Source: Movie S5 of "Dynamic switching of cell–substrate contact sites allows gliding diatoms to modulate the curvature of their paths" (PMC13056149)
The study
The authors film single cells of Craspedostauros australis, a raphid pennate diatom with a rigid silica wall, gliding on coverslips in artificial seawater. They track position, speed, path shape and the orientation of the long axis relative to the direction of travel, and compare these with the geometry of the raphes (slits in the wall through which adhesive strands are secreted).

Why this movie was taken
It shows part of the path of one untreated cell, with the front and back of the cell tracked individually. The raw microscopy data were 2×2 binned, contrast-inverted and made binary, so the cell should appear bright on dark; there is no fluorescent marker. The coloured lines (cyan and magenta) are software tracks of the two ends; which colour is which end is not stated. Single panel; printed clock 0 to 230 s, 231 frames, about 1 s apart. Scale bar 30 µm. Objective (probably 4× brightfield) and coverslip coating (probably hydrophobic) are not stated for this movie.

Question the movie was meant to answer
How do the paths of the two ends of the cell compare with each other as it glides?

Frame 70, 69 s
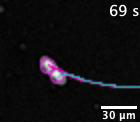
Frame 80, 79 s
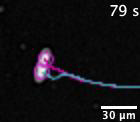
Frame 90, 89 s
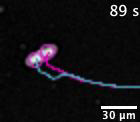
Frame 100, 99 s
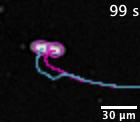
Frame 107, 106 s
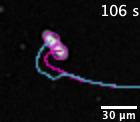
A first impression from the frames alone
The rear circles outside the front: the loops fit traction along the axis in the front half only. Seen: while the cell circles, the front's tracked point draws a loop about 17 µm wide and the rear's about 30 µm wide, with the two points about 12 µm apart. Inference: for a rigid rod, these radii (about 8.5 and 15-16 µm) nearly satisfy rear² = front² + separation². The front point would then move almost exactly along the cell's axis, and the point of zero side-slip would lie at it or within a couple of µm ahead. A towed rear would cut inside the bend, but this one swings outside. This is more specific than a hinge: the front half would behave like a rail-guided drive following a tight curve, while the rear half is laterally free. It would predict an effective steering radius near 8.5 µm, to compare with raphe curvature in the front half.

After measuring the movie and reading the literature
Circling diatom pivots about its front half
While this one gliding diatom makes two tight loops, the point of its rigid body that does not slip sideways stays about 8 µm ahead of its middle, so the back swings outside the front; in two other cells filmed with contact imaging the same point lay in whichever half was touching the glass.

A diatom in a rigid shell cannot bend, so a tight turn depends on where it holds the glass. The first reader saw the rear of this cell circle outside the front and inferred drive along the axis in the front half only.

Two things remain untested. Contact is not imaged in this movie, and no electron micrograph of this cell exists to compare its raphe with its path. So contact here is inferred and the raphe-radius prediction is open.

I fitted the cell body frame by frame, independently of the coloured tracks, and asked which point on the axis has no sideways motion. It lies in the front half in 114 of 114 frames: median 7.9 µm ahead of centre, SD 1.0, on a half-length of about 13 µm. Simulated rods with the measured noise are recovered within 0.6 µm wherever the pivot is put, so the middle and the rear are excluded. The +6 µm point runs at 7-9 µm radius and the -6 µm point at 16-17 µm, close to the reader's loops.

Contact imaging of two other cells supports the reading. In S7 the contacting half leads, and the zero-slip point is in it in 33 of 33 steps. In S6 the contacting half trails in 8 of 9 steps, and the point is again in the contacting half in 9 of 9. The pivot therefore follows contact, not the front as such. These are single cells with linked steps; in S7 the contact signal sits about 3 µm inward of the pivot; in S6 only early frames were usable, and one low-contrast step with the opposite sign was excluded.

The rail part is weaker. The radius varies more than noise predicts in both cells tested: 0.3-7.6 µm in S7 and 4.8-10.8 µm in S5. In S7 it is often far tighter than the raphe-curvature scale of Fig. 3B. A held site with variable pull fits as well or better, but traction shifting along the raphe is not excluded. Nor is the pivot constant in general: in S3 it drifts from about 7 to 12 µm as the path opens.

The source paper already has the core: the back spins about the leading apex, offset reaches 60°, one-branch contact makes tight turns, and either half can let go. Its Fig. S7 and S9 show variable and excess one-branch curvature. The nearest outside paper, PMC11962607, defines pivots about a cell end in other species. What is left is a measured pivot position tied to the contacting half, a modest addition.

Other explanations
The first two are versions of the best explanation and are not separated here.
1. Raphe-guided rail with local curvature setting the radius (the paper's one-branch model): about 25% as the full account. For: S5's radius of about 7 µm (0.14 per µm) is of the order of the curved raphe end and of the model's one-branch maximum (Fig. 3E). Against: variable radius in S5 and S7; 11 of 11 S7 steps over 30° have radius 1.8 µm or less, far tighter than the 0.1 per µm top of the Fig. 3B scale.
2. Pivot on a held adhesive site with variable forward pull: about 60%. For: variable radius, bursts of up to 65° per frame in S7. Against: steady rotation in S5; strands not imaged.
3. Both halves attached, turning about the middle: below 3%. A true pivot at 0 reads -0.3 in simulation.
4. Rear half attached or a towed rear in S5: below 3%. A true -8 reads -8.1. It does occur in S6, so it is a real alternative for other cells.
5. Tracking artefact or label swap: below 5%. The fit uses the cell body, not the coloured tracks.
6. Flow or drift: below 5%. Same pivot at all headings.

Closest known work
PMC13056149, the source (opened): same mechanism, pivot about the leading apex, offset angle, one-branch contact, and excess contact-point curvature in Fig. S9. Left as new: the position of the zero-slip point along the axis, its match to the contacting half whether leading or trailing, and the radius spread beyond noise.
PMC11962607 (opened by keyword): five other diatom species; its Pivot state has partly adhered cells rotating about an end, modelled at half a length from the centre. Here the point is at about 60% of that distance and the cell also advances.
PMC11420354 (opened by keyword): same species, myosin motion; no pivot kinematics in the passages returned.

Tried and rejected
My first version said the pivot stays at 7-9 µm in three cells; this was too wide. In S3 it is 6.8-7.4 in the tight turn but 8.8-12 as the path opens, and 23 µm, outside the cell, in the near-straight part. There a small constant offset angle dominates, so wide paths are not diagnostic.
S4 segmentation is disturbed by drawn tracks around frames 55-90 and 250; S3 of the same cell was used. Magenta and cyan exchange inside and outside in S4's wide loop; left unresolved.
S7: first scale and axis sign were wrong, corrected; ignore the mixed signs in a check.
S6: tracking lost the cell before about frame 100 and merged with overlays from about frame 81, so only 9 early steps are used; a tenth step, with both halves about equally bright, gave the opposite sign (-16 µm) and was excluded by the contrast cut.
Final-frame overlay widths are contaminated by entry and exit tracks.

